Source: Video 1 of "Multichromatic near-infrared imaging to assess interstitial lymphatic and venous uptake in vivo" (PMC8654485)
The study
The authors inject two near-infrared fluorescent tracers of different size together into living tissue (mouse tail, rat knee joint) and image how each is cleared from the interstitial space.

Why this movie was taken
It follows both tracers in the tail of one isoflurane-anaesthetised C57Bl/6J mouse (mouse 1) lying on its side. The mixture was injected into the skin at the tail tip; the view is upstream of the injection site. Left, red: D800, a small free dye (IRDye 800CW carboxylate). Right, blue: P40D680, IRDye 680RD attached to 40 kDa PEG. The tail contains two lymphatic vessels running parallel to the tail vein and artery; none is labelled in the frames. The filter was switched by hand every minute, so the panels were recorded in alternating one-minute blocks, not at the same moment; each has its own clock (min:s), which jumps between blocks. Recorded at 10 frames per second, played at 10× speed, over about 20 min. No scale bar is visible.

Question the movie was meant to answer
Where does each tracer's signal appear in the tail, and how does it change over time?

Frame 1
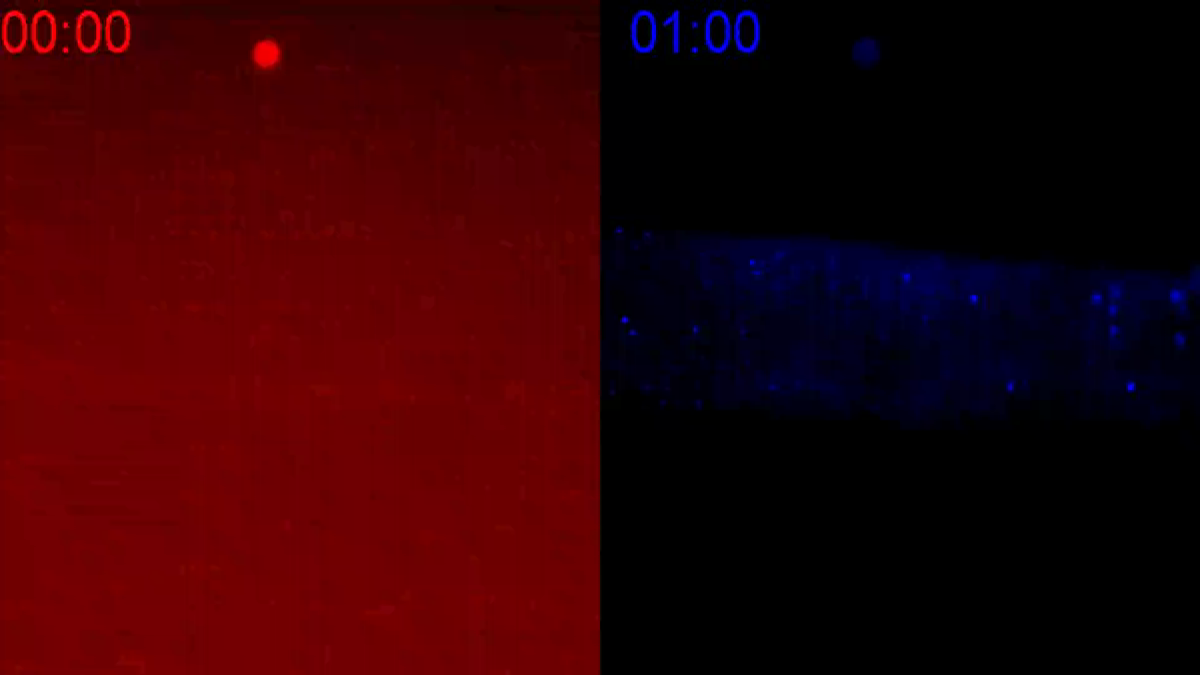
The mouse tail's skin drains its interstitial fluid by two routes: blood capillaries emptying into the tail vein, and initial lymphatics feeding two collecting vessels that run alongside the vein and artery toward the body. Size largely decides which route a solute takes. From other work, small molecules cross capillary walls readily and can leave in blood or lymph, whereas large polymers are mostly held back by blood endothelium and enter lymphatics through flap-like junctions between endothelial cells. Collecting lymphatics then drive lymph onward by rhythmic contraction of their muscle, with valves preventing backflow; isoflurane can weaken this pumping. Injecting both tracers at the tail tip tests this sorting: P40D680 should report lymphatic transport, while D800 could appear in lymphatics, the vein, or both.

At the start, neither tracer marks a vessel upstream. The tail appears faintly in the P40D680 channel at 01:00, without a continuous bright line along it, so no lymphatic filling is evident; the weak glow and scattered points are probably skin autofluorescence, hair follicles or surface contamination. In the D800 channel at 00:00, a field-wide haze extends beyond where the tail should lie and hides its outline, so it is background rather than evidence of dye in tissue, and weak early D800 arrival cannot be excluded.

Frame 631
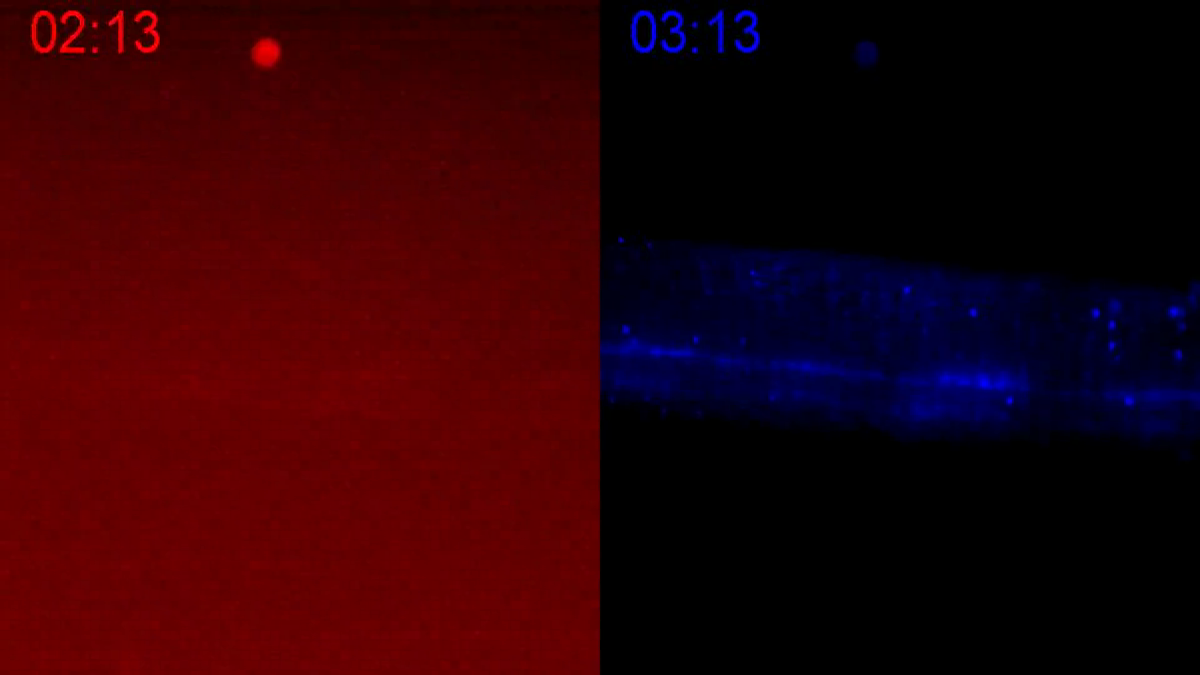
Collecting lymphatics have now taken up the polymer and are moving it along the tail in packets. P40D680 first clearly enters at one end of the field at 01:13, and the bright packet reaches the other end by about 01:16, leaving the vessel dim behind it. Further packets follow from about 01:33 and 01:49, and again at 03:08, by which time the line stays visible between them. All run the same way, presumably from the tip toward the body, and cross roughly three tail widths in about 3-4 seconds. A contracting segment expelling lymph would produce such a packet with a dim wake. The polymer's size favours lymph over vein, and the glow beside the line carries packets at similar times, so it may be a second path.

D800 shows that the small dye can enter lymph too. It collects faintly in one stretch between about 00:07 and 00:26, then moves along the tail in the same direction by 00:29 as that stretch empties. Little dye remains by 02:13, barely above haze.

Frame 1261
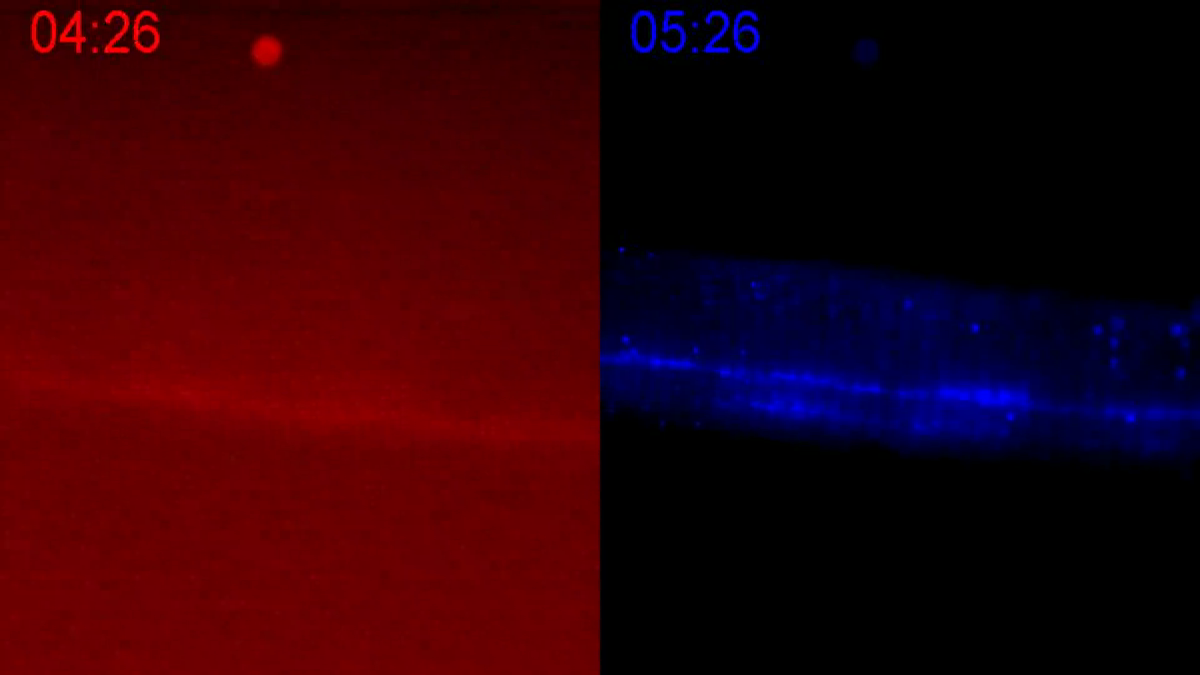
D800 now clearly enters a continuous vessel-like path: its band is faint at 04:05 and strengthens by 04:26 along the whole field together, without the travelling packet seen at 00:26-00:29. Steady arrival would suit the tail vein, fed by small dye absorbed into blood, although a lymphatic blurred by scatter remains possible. The band is broad and appears offset from the main P40D680 line toward the parallel glow; the tail drifts between blocks, so the offset is only suggestive here.

The polymer-carrying lymphatic keeps pumping and carries more tracer. P40D680 packets sweep the field from about 03:26, 03:41, 05:05 and 05:17, always in the direction of the first packet, with roughly 12-18 seconds between those recorded in sequence. Each takes about 3-6 seconds to cross, the vessel dims behind it, and the stretch then refills. This moving front makes contraction the likely cause, although the vessel wall is not resolved. After the packet at 05:17-05:20, a stretch of the parallel glow stays bright while the main line has emptied, so it is probably a second lymphatic rather than scatter alone.

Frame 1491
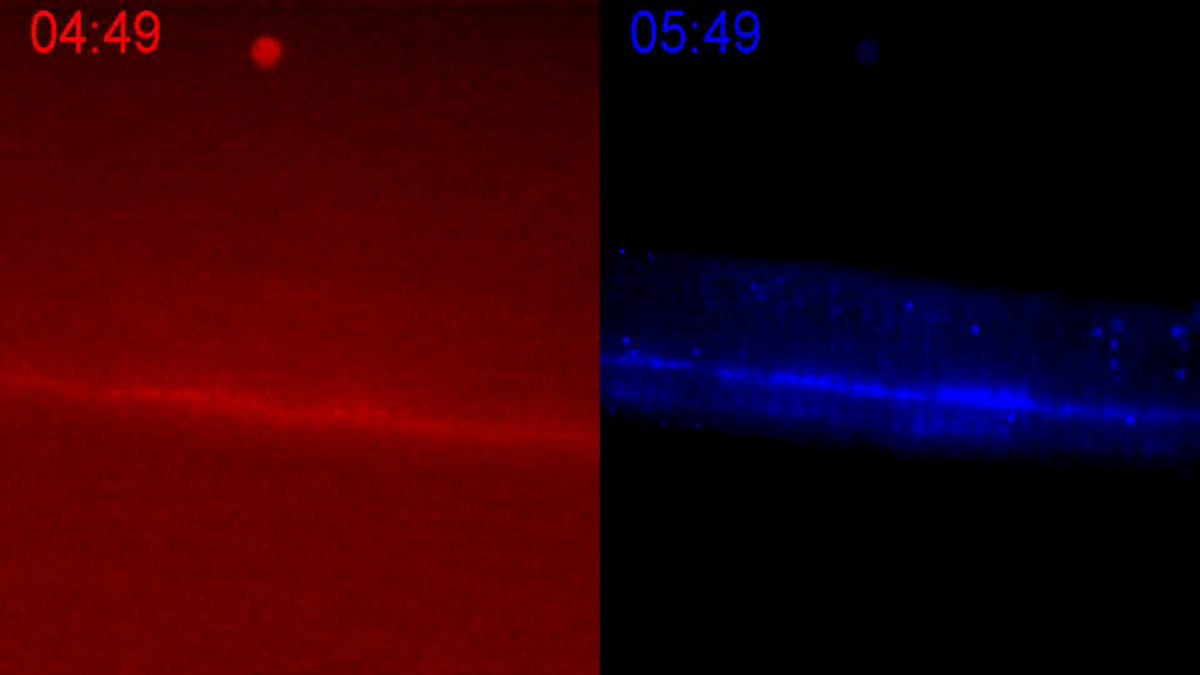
The P40D680-carrying lymphatic is moving lymph in travelling pulses. A packet enters at about 05:33, fills the gap in the middle as it passes and reaches the far end of the field by 05:36, while the stretches behind it dim in the same order. They partly refill by 05:44, and the next packet enters at about 05:48. Packets about 15 seconds apart, all running away from the end where tracer first arrived, fit rhythmic contraction carrying lymph from the tip toward the body. The skin glow holds steady, so focus or tail movement is unlikely.

The parallel glow pulses on slightly different timing: its packets enter at about 05:30 and 05:45, some three seconds before those of the main line, and one of its stretches empties by 05:32 before the main line does. That supports a second collecting lymphatic.

D800 keeps arriving steadily, and no pulse travels along it. Its band sharpens into a thin line by 04:49. A vessel without pulses, while both polymer paths pump, is more probably the tail vein than either lymphatic, although the blocks alternate and it is unlabelled.

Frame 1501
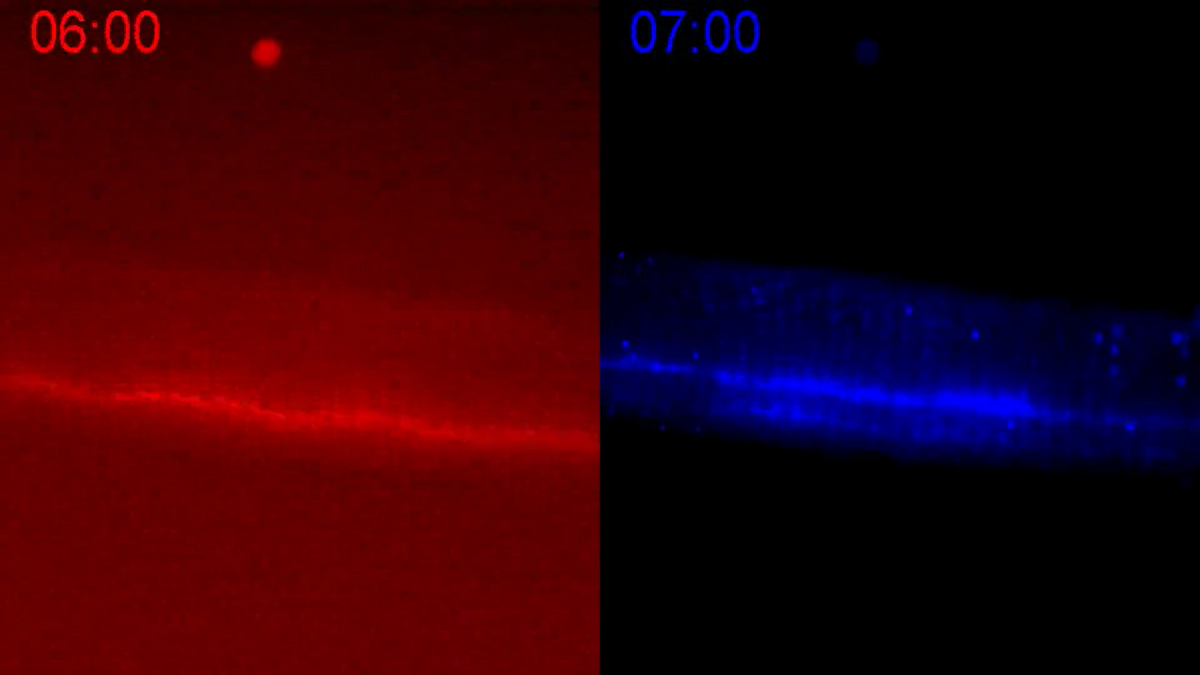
Both tracers continue to accumulate in their vessel paths. The D800 line is brighter and more continuous at 06:00 than at 04:49, with dye still sharply confined to a narrow channel. Thin, irregular segments keep a lymphatic plausible, but do not exclude the vein. D800's path still lies between the main P40D680 vessel and its parallel glow, matching neither exactly. D800 also now faintly reveals the tail's far edge. Diffusion from the tail tip this fast is unlikely, so some dye may have entered blood and returned to the skin, though scattered light could contribute.

The polymer-carrying lymphatic is fuller along its middle stretch at 07:00, while its continuation beyond the abrupt end of that stretch is dimmer. Another stretch of the parallel glow has brightened into a short line, strengthening the case for a second lymphatic path. Both changes span unrecorded minutes, so added polymer cannot be separated from a different pumping phase.

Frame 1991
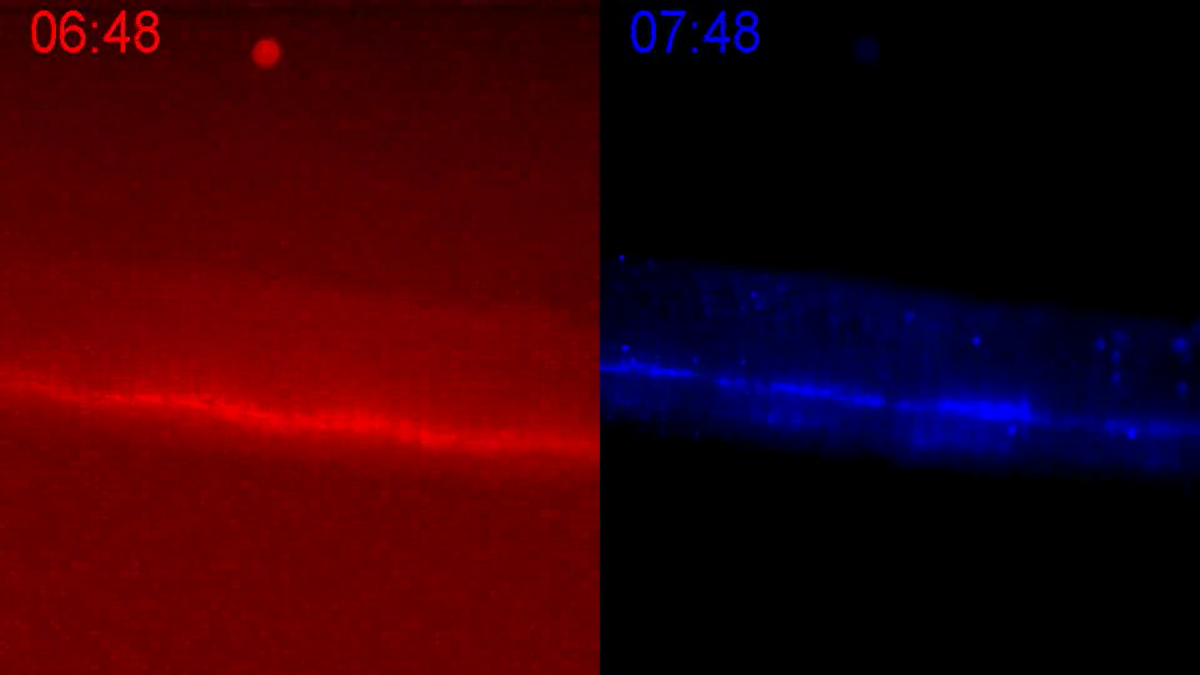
The polymer-carrying lymphatic keeps filling and emptying by travelling contractions. A P40D680 packet is already crossing at 07:00 and leaves the middle stretch thin; it refills gradually by 07:24. Further packets enter at about 07:26 and 07:41, sweep along the tail in the direction of the earlier ones, and leave the middle broken again by 07:48. Intervals of roughly 26 and 15 seconds show an uneven rhythm. The continuation that brightens by 07:08 lies on the side packets come from, so it is probably refilling rather than receiving lymph expelled from the middle. The static gaps recur at the same places in both polymer paths and the line bridges them as packets pass, so overlying tissue or image processing may explain them better than valves.

The short parallel line empties when a packet passes along its own path at about 07:14-07:17, some 12 seconds before the main vessel's next strong one. The second lymphatic therefore contracts largely on its own schedule.

D800 brightens and becomes more continuous by 06:48 with no travelling pulse. That suits steady flow in the vein better than a pumping lymphatic, though its identity is not labelled.

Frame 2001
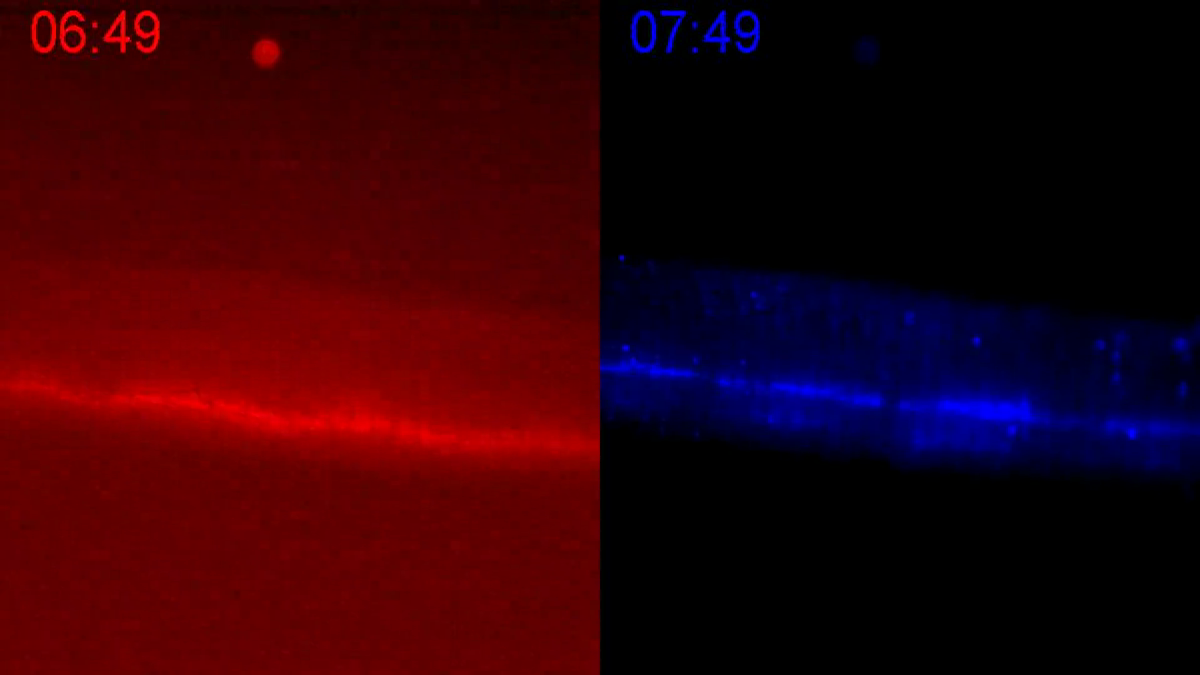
Neither drainage path changed visibly over this single second. The polymer-carrying lymphatic stays in the thinned, broken-up state left by the packet that entered at about 07:41, with P40D680 showing the same gaps at 07:49 as at 07:48. That fits a refilling phase lasting many seconds, which one second is too short to show. The D800-carrying vessel also holds its brightness and course from 06:48 to 06:49. Its slight changes in grain are no larger than noise, so they are not evidence of pulsation.

The brightest P40D680 stretch and the glow beside it share nearly straight, abrupt limits across the tail, which a valve or contracting segment would not readily impose on both. Overlying tissue or video compression probably sets those limits. The two paths' separate pulse times, seen in the preceding block, still favour two lymphatics.

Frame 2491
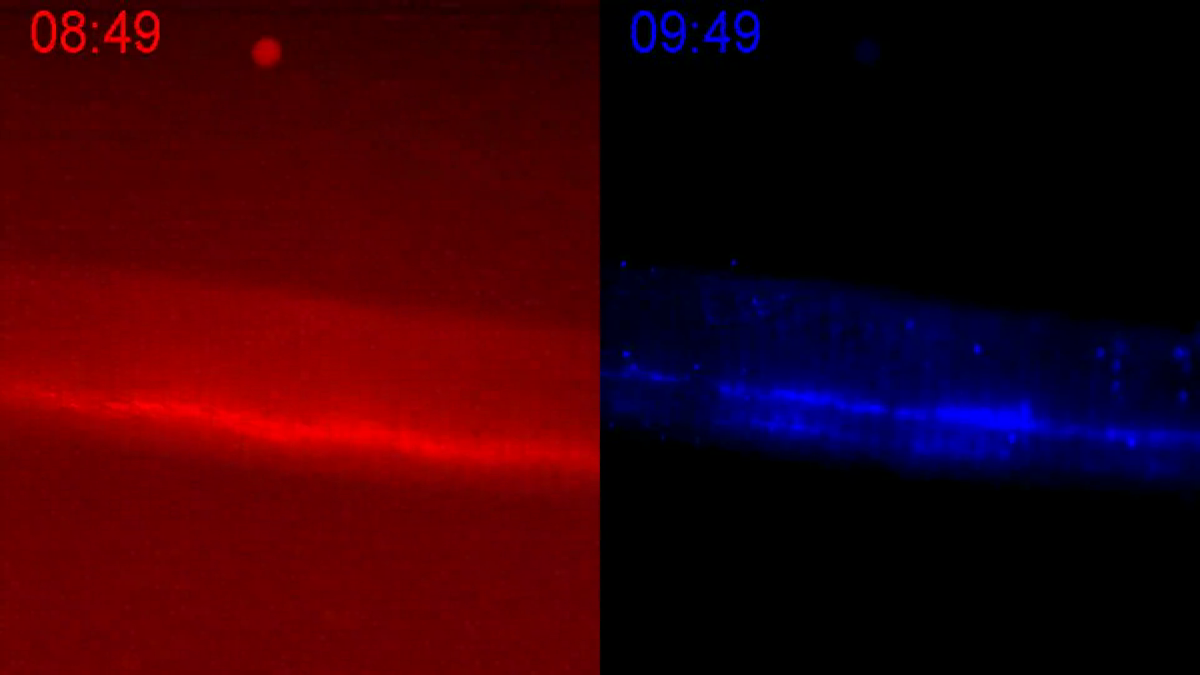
D800 is spreading beyond its vessel into the tail tissue. By 08:07 the skin glows out to the tail's far edge, which stays plainly outlined through 08:49, while the main line looks slightly broader and less crisp than at 06:49. Because the tissue gained somewhat more than the line, scatter alone is a weaker explanation. Dye absorbed into blood and leaking from skin capillaries is probable, but leakage from the vessel itself could add to it. The D800 line carries no travelling pulse although the polymer-carrying lymphatics are pumping in the alternating minutes, which favours the vein without proving it.

P40D680 stays largely confined to its lymphatic paths. The main vessel is dim and broken at 09:07, refills from the end where packets enter by about 09:10-09:16, and then carries one full packet across the field at 09:32-09:36, leaving it broken again by 09:41. Only this one full packet crosses the main line in the recorded 50 seconds, so pumping has become slower or less regular. The second path pulses at about 09:07 and again near 09:33, and one of its stretches stays filled after the main line empties.

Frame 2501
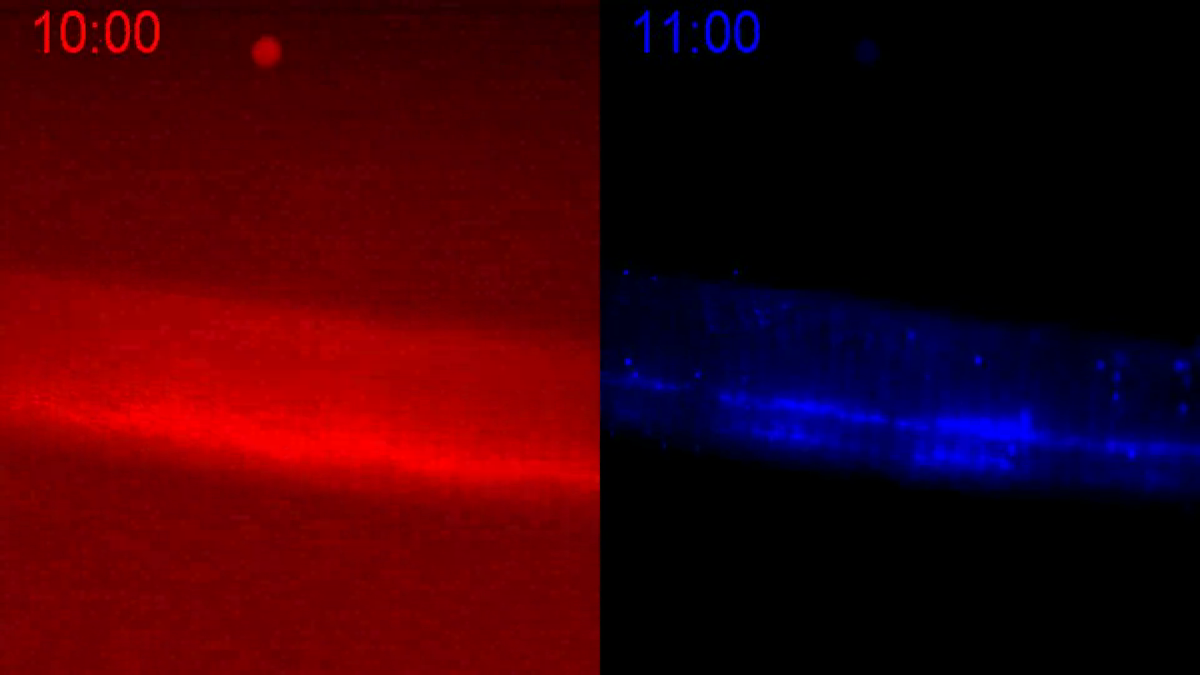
D800 has accumulated further in the tail tissue, and its vessel no longer stands out as a crisp channel. By 10:00 the skin is brighter out to the tail's far edge, while the narrow, segmented line of 08:49 has become a broad band that grades into the tissue on one side. Delivery by blood with leakage from skin capillaries remains probable. Dye escaping the vessel, or a neighbouring vessel filling, could widen the band, but the tail shifted slightly and this frame resolves less fine detail, so its full width cannot be read as leakage. A diffuse rise fits a small, freely permeating dye, but does not identify the vessel as the vein.

P40D680 shows no comparable tissue rise and its lymphatic stays narrow, as expected for a polymer retained in lymph. The main line is still segmented at 11:00, but a short line beside its brightest stretch has strengthened. That could be renewed filling of a parallel path, though the shared abrupt limits persist and the unrecorded minute hides how it arose.

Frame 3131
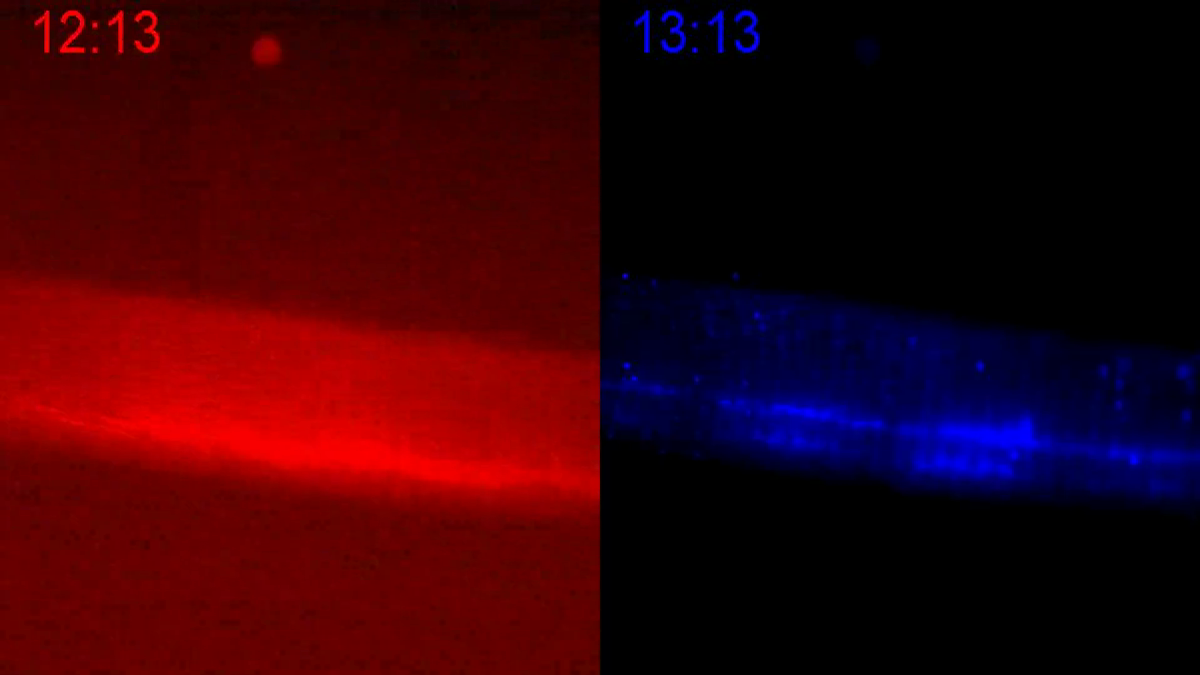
The polymer-carrying lymphatics have stopped visible pumping. No P40D680 packet crosses either path from 11:00 to 11:49 or from 13:00 to 13:13, whereas the block from 09:00 still contained one full crossing. The main line keeps its gaps and is slightly dimmer at 13:13. The change therefore fell between about 09:36 and 11:00, partly in an unrecorded minute. In rat tails, packet frequency and speed peak soon after injection and then decline (PMC3744037), so draining of the injected fluid could contribute, as could isoflurane. The short parallel line persists, so lymph probably remains in the second path without being expelled. No tissue rise accompanies it, so the polymer is still retained.

D800 continues to build up in the tail tissue, which brightens gradually and fairly evenly from 10:00 to 12:13 out to the far edge. The rise is not a front advancing from the vessel, so dye recirculating in blood and leaking from many skin capillaries remains the likelier source, with scatter contributing. The vessel band gains less visibly, though near-saturated display could hide further gain. A thin line is visible within the band at one end of the field by 12:13, so at least part of the dye still runs in a narrow channel.

